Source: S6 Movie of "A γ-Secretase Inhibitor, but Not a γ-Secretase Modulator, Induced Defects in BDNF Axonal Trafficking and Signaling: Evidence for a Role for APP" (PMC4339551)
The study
The authors treat cultured rat embryonic neurons with a γ-secretase inhibitor (BMS-299897) or a γ-secretase modulator (sGSM41), drugs that act on processing of amyloid precursor protein (APP), and examine axonal transport and signalling of the growth factor BDNF and other neuronal features.

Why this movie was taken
It belongs to a set testing whether APP has a part in how the inhibitor acts on transport. Rat E18 hippocampal neurons in a microfluidic chamber were transfected with siRNA against APP for 72 h, then given BMS-299897 for 24 h (1 µM in most experiments). Companion movies show vehicle + APP siRNA and BMS-299897 + control siRNA. BDNF tagged with quantum dots (QD655; bright spots on black) was added to the distal axon chamber for 2 h; the view is of axons in the microgrooves, which are not themselves labelled. Right is retrograde (towards the cell body), left is anterograde. Single panel, 100x objective, 1 frame/s; printed clock 0 to 71 s in the usable frames. Scale bar 5 µm.

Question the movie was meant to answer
In inhibitor-treated neurons with reduced APP, do the QD-BDNF spots move, and if so in which direction, how fast and how steadily?

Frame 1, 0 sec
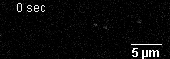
These axons belong to rat hippocampal neurons and run through microgrooves that separate their tips from their cell bodies. At the tips, BDNF binds TrkB (and p75NTR) and is taken up by endocytosis. In work on other neurons, dynein then carries the resulting signalling endosomes along microtubules to the soma, often at around 1 µm/s with pauses, so that growth factor sensed far away can influence survival and gene expression.

The experiment asks whether APP links γ-secretase to this traffic. Blocking γ-secretase leaves membrane-bound C-terminal fragments of APP uncleaved, and they can accumulate. APP siRNA should reduce the supply of those fragments. If they are what impairs transport, BDNF carriers here should run more normally than in inhibitor-treated neurons that keep APP; if not, another γ-secretase substrate may be responsible.

At the start, the axons hold few detectable carriers: two faint QD-BDNF spots lie less than 2 µm apart, and a third sits about 5 µm further toward the cell body. Because BDNF was given only to the distal chamber, these are probably endosomes already carried into the axon. They roughly line up along the groove, but the unlabelled axons leave open whether they share one. A single frame cannot show whether any is moving or paused.

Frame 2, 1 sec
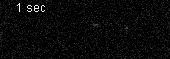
One BDNF carrier holds its place while another may be running toward the cell body. The endosome nearest the axon tips shifts by no more than about 0.1 µm in this second, so it is probably paused: its motors may be disengaged or opposed, or it may be tethered.

The second spot is gone from beside it, and a spot now lies about 3.4 µm further toward the soma at nearly the same level across the groove. If this is the same endosome, it moved retrogradely at about 3.4 µm/s, presumably driven by dynein. That is fast, though bursts above 2 µm/s have been reported for neurotrophin endosomes in other neurons.

The carrier nearest the soma is no longer detected. It could have moved or gone dark, since single quantum dots blink, and blinking could also mimic the jump. A retrograde run is therefore plausible but needs the next frames, and says nothing yet about APP's role.

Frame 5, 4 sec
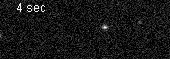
The BDNF carriers show little sustained transport in these three seconds. The endosome nearest the soma is detected again, shifts back and forth by less than about 0.5 µm and ends close to where it began, so it is probably paused or tethered, and its absence at 1 s was probably blinking. The middle carrier creeps about 0.7 µm toward the cell body, mostly in the first second, then is lost. That is far slower than the suggested 3.4 µm/s.

The much brighter carrier now seen lies roughly where the spot that seemed to make that run started, so the earlier run now looks doubtful: different endosomes may have taken turns being visible. It could instead be the tipward carrier, last faintly seen at 2 s, moved retrogradely at about 1 µm/s, or an endosome holding several QD-BDNF that came into focus. A faint carrier flickers at the tipward edge at 2 and 4 s; it was weakly visible there at 0 s, so it is probably parked, not a new arrival. None of this yet tests APP's role.

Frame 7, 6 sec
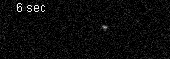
The brightest BDNF carrier makes no net progress over these two seconds. It sits about 0.4 µm nearer the cell body at 5 s, then is back within about 0.1 µm of its starting place at 6 s. Its signal is faint and irregular at 5 s, so much of that excursion could be error in locating it. If real, the shift could be a short dynein-driven step countered by kinesin, or an endosome jiggling on a tether.

This stillness weakens the idea that the carrier had just arrived on a 1 µm/s run, unless the run ended at 4 s. An endosome already parked here that brightened or came into focus now seems at least as likely. Its dimming after 4 s probably reflects quantum dot blinking or a focus change, not loss of BDNF.

The carrier nearest the soma fades to a trace but stays within about 0.4 µm of its place, so it is still parked. The possible one at the tipward edge is undetected at 6 s, without a traceable departure.

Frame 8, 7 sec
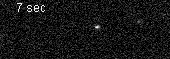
The brightest BDNF carrier appears to back up toward the axon tip, roughly 1.1 µm in one second, well beyond its earlier jitter. A step of that size and direction would fit kinesin winning over dynein, since endosomes often carry both motors and can reverse. If so, the carrier was not firmly tethered at 6 s, and its cargo is losing ground on the way to the soma.

Its spot is now brighter, with a dimmer tail on the somaward side, as a brief move during the exposure might leave, though noise or a second nearby dot could do the same. The renewed brightness also supports blinking or focus, not BDNF loss, as the cause of the earlier dimming. An alternative is that this is the original tipward carrier lighting up again while the other went dark.

A faint spot reappears toward the soma, probably the parked carrier blinking on. One apparent reversal says little about APP.

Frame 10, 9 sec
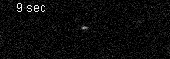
The brightest BDNF carrier runs further toward the axon tip, then stops and may begin to turn back. It covers roughly 2.3 µm between 7 and 8 s, about twice the previous step and in the same direction. Axonal microtubules point their plus ends outward, so a kinesin probably drove this run. That speed is high for kinesin-1 but within the range reported for fast axonal vesicles.

The run carries it beyond where the original tipward carrier appeared parked, making it less likely that this was simply that endosome lighting up again.

By 9 s it sits about 0.5 µm back toward the soma, dimmer and stretched along the axon. Dynein may be regaining control, but an overlapping second endosome could also stretch the signal.

The somaward carrier shifts perhaps 0.7 µm tipward, too little for shared drift to explain the main run, then fades to a trace. Another carrier may appear briefly at the tipward edge at 8 s. BDNF is mobile here, but not yet progressing steadily somaward.

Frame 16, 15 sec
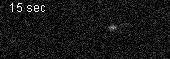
The brightest BDNF carrier has reversed and now heads for the cell body, in bursts. It regains roughly 4.5 µm in six seconds, about 0.75 µm/s net, ending more than 1 µm beyond where its tipward run began. More than half comes between 9 and 10 s, at over 2.5 µm/s. It then slips back, advances again, slows, and may slip once more at 15 s. Dynein probably dominates, with kinesin or obstacles interrupting; the endosome apparently kept the ability to move both ways.

The faint somaward carrier lingers until 12 s, then seems to jump about 2.4 µm tipward, to within about 1.5 µm of the bright one. Opposite movement argues against shared drift, though blinking could swap one endosome for another. They stay slightly offset and show no sign of fusing.

Another faint carrier enters from the tip side at 11 s, is further in at 13 s and then falls back. It lies well to one side, probably in another axon. Retrograde transport works here, unsteadily; APP's role needs the companion movies.

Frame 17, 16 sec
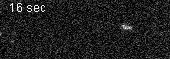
The brightest BDNF carrier appears to resume its run toward the cell body, gaining roughly 2 µm in this second, similar to its fastest earlier burst. Dynein probably regained control quickly, so any slip at 15 s was only a brief interruption, and the endosome has now passed the place where its tipward run began.

Its signal is brighter and stretched along the axon, as movement during the exposure would leave. However, the faint neighbouring carrier lay almost exactly here a second ago. The two may now overlap, which would also explain the stretching, or the faint one may have brightened while the other went dark, in which case the run would be only apparent. If they do overlap, one frame cannot tell passing from fusion.

Near the tipward edge, a faint carrier in what is probably another axon stays almost still, and a further possible one shows at the edge itself. Retrograde movement remains fast but intermittent.

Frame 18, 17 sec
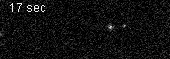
The overlapping BDNF signal has resolved into two separate endosomes, so it was probably two carriers side by side, with no sign of fusion. The fainter one lies close to the tipward end of the earlier stretched signal, near where the faint neighbour sat at 15 s, and has probably stayed almost put. The brighter one now lies roughly 3 µm toward the axon tip from the somaward end of that signal.

If it is the same bright carrier, it reversed again at about 3 µm/s, probably driven by kinesin, and lost its latest gain. That is fast for a single motor. A swap, with the neighbour lit and the bright carrier dark at 16 s, is not excluded; but the stretched signal then had two lobes, one at the fainter endosome's place and one further somaward on the bright carrier's own line. Both may therefore have been lit, which favours a real excursion out and back.

At the tipward edge, one faint carrier stays put and its neighbour is undetected. Steady somaward delivery is still not established.

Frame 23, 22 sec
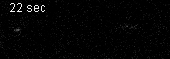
Two BDNF carriers now gain ground toward the cell body, both by bursts and setbacks. The bright endosome advances about 0.8 µm in each of the first two seconds and slips back over 1 µm at 20 s, so dynein probably wins only narrowly at first. At 21 s one signal sits almost exactly where the faint neighbour was, and another lies about 3.6 µm ahead of the bright carrier's last place, level with its path. Either the bright carrier ran quickly past a parked neighbour, or it regained about 1 µm while the neighbour ran about 2.4 µm. At 22 s both are faint and less than 1 µm apart.

The tipward carrier, nearly still at 17 s, starts moving: it nets roughly 2.7 µm in five seconds, fastest between 18 and 19 s at nearly 2 µm/s, so it was paused, not permanently held. It tracks along a slight slant and retreats along it at 20 s, as expected of an endosome following one axon. Both carriers slip together then, so some drift is possible, but their other steps differ in size.

The faint neighbour merges with the bright carrier's signal at 19 s, then reappears separately, again without evidence of fusion.

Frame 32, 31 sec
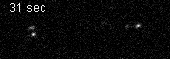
Three BDNF carriers now behave differently, so motor balance is probably set endosome by endosome. Nearer the soma, a carrier is clear again from 23 s and advances nearly 4 µm by 27 s, about 0.9 µm/s without visible reversal. It follows the bright carrier's line; if it is that endosome, it has gained about 7 µm since 20 s, the longest somaward run so far, probably with dynein engaged. It then loses about 3 µm by 31 s, fastest between 28 and 29 s at about 2 µm/s, as if kinesin had taken over, though a swap of visible endosomes remains possible.

A new one enters at the tipward edge at 28 s and runs about 5 µm toward the cell body by 31 s, at 1.7 µm/s without visible reversal, probably dynein-driven. It comes up beside the earlier tipward carrier but stays offset, so they are perhaps in adjacent axons. That slower endosome idles until 26 s, then gains a little over 2 µm, unseen at 30 s, probably through blinking.

The new arrival moves oppositely to the carrier nearer the soma, ruling out drift as the main cause. Sustained retrograde transport is therefore possible here, though not shared by every carrier. APP's role still needs the companion movies.

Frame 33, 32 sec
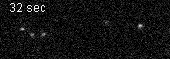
The BDNF carriers near the axon tips appear to part, with one continuing toward the cell body while another backs away. In the lower of the two tracks, one endosome now lies about 1.6 µm further somaward, and another remains within about 0.3 µm of the earlier bright position. Each is dimmer than that single signal, and together they roughly match it, so two carriers may have overlapped at 31 s: a dynein-driven one that ran on at about 1.6 µm/s, and one that is paused. A previously dark endosome lighting up is also possible.

The carrier in the neighbouring track seems to lose about 1.5 µm toward the tip, along a slight slant as its axon might run, probably through kinesin. A fresh arrival, with the old carrier gone dark, could look the same.

Nearer the soma, the bright carrier gains only about 0.4 µm, so its tipward loss has halted, without a clear restart. Its faint neighbour is undetected, probably through blinking.

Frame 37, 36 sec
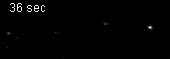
The BDNF carriers still choose direction individually, and some gain ground toward the cell body. The bright endosome nearest the soma restarts, netting about 1.6 µm in four seconds, mostly in one burst between 34 and 35 s, then slips slightly. Dynein probably wins only intermittently. Its signal splits into two close peaks at 34 and 35 s, so it may carry two dots, overlap another endosome, or blur through movement.

The leading carrier in the lower tipward track also continues somaward, about 2 µm, but slows after 33 s and dims to a trace. Its paused companion is lost at 33 s, probably through blinking. The carrier in the neighbouring track moves oppositely, a little over 2 µm tipward by 36 s despite a small recovery, which makes a sustained, kinesin-driven reversal more likely than a swap.

A faint carrier midway, already weakly visible at 32 s but overlooked in the last note, moves tipward, then returns with almost no net gain. Mixed directions rule out drift as the main cause.

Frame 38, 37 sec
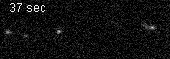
The BDNF carriers mostly make short somaward gains or pause in this second. The leading carrier in the lower tipward track, only a trace at 36 s, is clear again about 0.5 µm nearer the cell body, so its dimming was probably blinking or focus, and dynein still carries it, slowly. The backing carrier in the neighbouring track shifts by only about 0.2 µm, so its tipward retreat has stalled, at least briefly.

The bright endosome nearest the soma gains perhaps 0.3 µm. A dimmer, slanting tail reaches about 1.5 µm behind it; a second endosome converging from another axon, or the faint neighbour relighting, would explain that slant better than movement blur alone. The midway carrier is at best a trace, and reaching the tail would take roughly 7 µm/s, so it probably dimmed without joining it.

Near the tips, another faint carrier appears. It may have run about 1.3 µm somaward from a trace at 36 s, but the raised background noise makes that link uncertain.

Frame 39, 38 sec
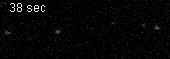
The bright BDNF carrier nearest the soma keeps advancing, gaining about 0.8 µm in this second, faster than in the previous one. Dynein therefore probably still dominates. The tail behind it has become a separate faint spot that stays close to the tail's tipward end while the bright carrier pulls ahead. This favours a second endosome, now lagging or paused, over movement blur, and there is no sign of fusion; its slanted shape still fits a path at an angle to the bright carrier's.

The midway carrier is faintly detected again, about 1.2 µm nearer the soma than where it was last clear at 36 s and far short of the tail, so it dimmed while creeping somaward and did not run to join the tail.

Nearer the tips, both larger carriers shift by no more than about 0.3 µm, so the leading one has paused and the backing one remains stalled. The faint carrier between them is undetected. Signals and background dim together, so the fading is not evidence of BDNF loss.

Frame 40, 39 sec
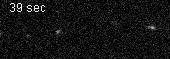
The bright BDNF carrier nearest the soma appears to reverse, giving back about 0.7 µm toward the axon tip, nearly all it gained in the previous second. Kinesin has probably outpulled dynein again, since the carrier's advance never lasts long here. The lagging endosome is no longer separate: a dimmer peak now adjoins the bright one on its tipward side. It may have run up to about 0.9 µm somaward to meet it, though blur from the reversal or a swap in which dot is lit could look similar. Contact does not show fusion, as this pair has parted before.

Near the tips, the leading carrier stays within about 0.2 µm, so its pause continues. The backing carrier is gone from its place and a signal sits at the tipward edge, about 1 µm away, so its stall was probably brief and its kinesin-driven retreat has resumed; a new arrival is possible. The faint carrier between them may be relit, and the midway one is a near-stationary trace. Opposed to the paused leader, these moves are not drift.

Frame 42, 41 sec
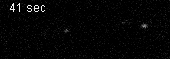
The close pair of BDNF carriers nearest the soma parts again, so their contact at 39 s was probably passing or overlap, not fusion. At 40 s a dim endosome holds the place of the earlier bright one, while a brighter one lies about 3 µm closer to the axon tips. One of the pair may have made a fast kinesin-driven run, but a third endosome lighting up could look the same. By 41 s only one bright spot remains, between those two places. Its brightness and slight sideways offset fit the tipward endosome better, now carried back somaward by dynein at nearly 2 µm/s; the dim one has probably gone dark.

Nearer the tips, the leading carrier ends its pause, gaining about 0.5 µm and then 0.9 µm toward the soma. The midway trace seems to creep the same way. Their unequal steps argue against drift as the main cause. The other tipward carriers are undetected, so their retreat cannot be followed.

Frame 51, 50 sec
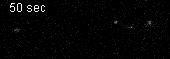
The leading BDNF carrier makes the most persistent somaward run since the one it began at 28 s. It covers roughly 8 µm in nine seconds, just under 1 µm/s on average and nearly twice that between 46 and 47 s, with no visible reversal. Dynein probably stays engaged. It shifts sideways after 48 s, perhaps following a bend, although the midway endosome relighting on that line could mimic this last step.

The bright carrier nearest the soma instead nets about 2 µm tipward: it slips until 43 s, gains nearly 3 µm by 45 s, drops back over 2 µm between 46 and 47 s, and slips again by 50 s after a small recovery. Kinesin could drive that drop, but a swap between lit endosomes remains possible. Just to the side, a fainter endosome makes no lengthwise progress from 44 s, though it shifts sideways by up to about 1 µm, so shared drift cannot explain these moves.

Near the tips, one faint carrier appears to retreat and fade by 46 s; another, offset sideways, appears at 47 s, advances about 2 µm, then stalls. Sustained retrograde transport thus coexists with indecisive carriers.

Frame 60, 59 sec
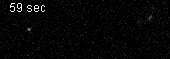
The lone BDNF carrier near the axon tips ends its stall and gains about 2 µm toward the cell body. It first wavers and slips slightly, then jumps nearly 3 µm between 54 and 55 s, gives back about 0.5 µm, advances about 1 µm more by 57 s and slips a little by 59 s. Dynein probably re-engaged after a brief contest with kinesin or an obstacle, although a step of almost 3 µm/s could also be a swap between lit endosomes on the same line.

The leading carrier may keep running at nearly 2 µm/s until 53 s, its path slanting away to the side, but with several endosomes nearby and no clear signal at its last place, its identity is uncertain. Two bright spots nearly touch at 52 s, overlap at 53 s, and appear apart again at 54 s, one about 1 µm further somaward. This suggests passing, not fusion. Both are then lost, by exit, blinking or focus.

From 56 s a somaward endosome shows little lengthwise progress. Its sideways shifts of up to 1 µm could be a bending axon or neighbours lighting in turn; the tipward carrier does not share them, so they are not drift.

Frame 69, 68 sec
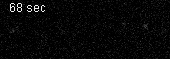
The carrier near the axon tips fails to hold its advance, so its engagement with dynein is probably short-lived. It slips nearly 1 µm, gains roughly 2.5 µm toward the cell body by 62 s, then creeps back. Between 65 and 66 s it drops more than 2.5 µm tipward, and continues more slowly, ending about 2.6 µm behind where it stood at 59 s. Kinesin probably drove the drop, though a swap of lit endosomes could mimic it.

Nearer the soma, an endosome makes no lengthwise progress through 67 s but still shifts sideways. A second one, about 2 µm tipward, is lit beside it at 62 and 64 s; it lies too far off to account for those shifts, so an axon bending or running steeply there fits better. This near-stillness during the tipward carrier's advance rules out drift there.

A bright carrier appears at the somaward edge at 64 s, probably re-entering from the soma side, and backs tipward, about 0.8 µm at 65 to 66 s and the same again by 67 s. The dimmer spot about 2 µm further on at 68 s would continue this retreat, probably kinesin-driven, though the dimming leaves a swap possible. Bidirectional movement persists, with little somaward delivery in this interval.

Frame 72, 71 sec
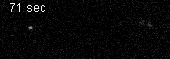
The carrier near the axon tips wins back most of its lost ground, so dynein has probably re-engaged after the drop at 65 to 66 s. It gains roughly 1.3 µm toward the cell body, pauses for a second, then gains another 1.5 µm along the same slight slant.

Nearer the soma, one endosome apparently runs about 2.5 µm and then 1 µm somaward to the edge, and is gone by 71 s, probably by exit. Another, overlapping it at 69 s, slips back about 1 µm over two seconds, while a faint third seems to follow somaward. Shared drift could contribute to the first second, when all move alike, but not to the last, when the tipward carrier and the slipping one move oppositely.

Across the movie, BDNF carriers make retrograde bursts of about 1 to 2 µm/s or more, but often pause or reverse. The few runs kept up for ten seconds or longer average about 0.6 to 0.9 µm/s. Whether lowering APP altered this requires comparison with the companion movies.

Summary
BDNF taken up at axon tips probably travels in endosomes on microtubules, with dynein pulling toward the soma and kinesin toward the tip. Few carriers are visible at 0 s. Until 9 s, the brightest jitters, then appears to run tipward. From 9 to 27 s it apparently moves about 11 to 12 µm somaward, with several setbacks and some uncertainty of identity at 16 to 22 s, and then loses about 3 µm by 31 s.

At 28 s another enters from the tip side and runs roughly 5 µm somaward by 31 s, at about 1.7 µm/s. It slows, pauses at 38 to 39 s, then covers about 8 µm between 41 and 50 s, although its last step is uncertain; it may continue along a bend until 53 s. Meanwhile, a neighbour retreats and carriers nearer the soma alternate direction. From 50 to 71 s, one tipward carrier advances, drops back and recovers, while somaward endosomes hold their place, retreat or probably exit. Quantum dot blinking interrupts many tracks.

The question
The movie answers partly. QD-BDNF carriers do move in both directions. The clearest retrograde example, from 28 to 50 s, averages about 0.85 µm/s, with bursts near 2 µm/s and one pause; the bright carrier averages about 0.65 µm/s from 9 to 27 s. Both are near the roughly 1 µm/s net reported for QD-BDNF in sensory axons [PMC9008462]. Others are unsteady: tipward at 7 to 8 s, apparently tipward again from 27 to 31 s, and dropping back at 65 to 66 s. Apparent steps reach 2 to 3.6 µm/s, but the fastest could be swaps between blinking endosomes. Opposite movements at 31 to 36 s rule out drift as the main cause. Population speed and pause time cannot be measured reliably here. In the one field of each companion, carriers given BMS-299897 with control siRNA wander without a comparably long somaward run, while vehicle with APP siRNA shows at least two such runs. That fits a part for APP but does not establish it.

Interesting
1. Carriers near each other move oppositely at 32 to 36 s, suggesting that direction is set endosome by endosome. Confidence is moderate, because axons are unlabelled. Two-colour imaging with an axon marker and tagged dynein or kinesin adaptors could test this.

2. Carriers pause and reverse repeatedly (7 to 22 s, 59 to 71 s), probably through competing motors, with obstacles or microtubule ends as alternatives. Purified dynein and kinesin-3 on one vesicle are enough to give reversals [PMC10662051], yet QD-BDNF rarely reversed in sensory axons [PMC9008462]. Reversals seem likely here, individual fast steps less so. Faster imaging with non-blinking labels, followed by acute dynein or kinesin inhibition, could separate real reversals from swaps; a microtubule marker could show whether pauses recur at fixed sites.

3. Endosomes meet or overlap, then appear apart (16 to 17 s, 39 to 41 s, 52 to 54 s), suggesting passing rather than lasting fusion. Confidence is low to moderate, since blinking and adjacent axons could mimic this. BDNF in two dot colours, with an axon label and Rab5 or Rab7 markers, could show whether meeting endosomes share an axon, mix cargo or belong to different maturation stages.

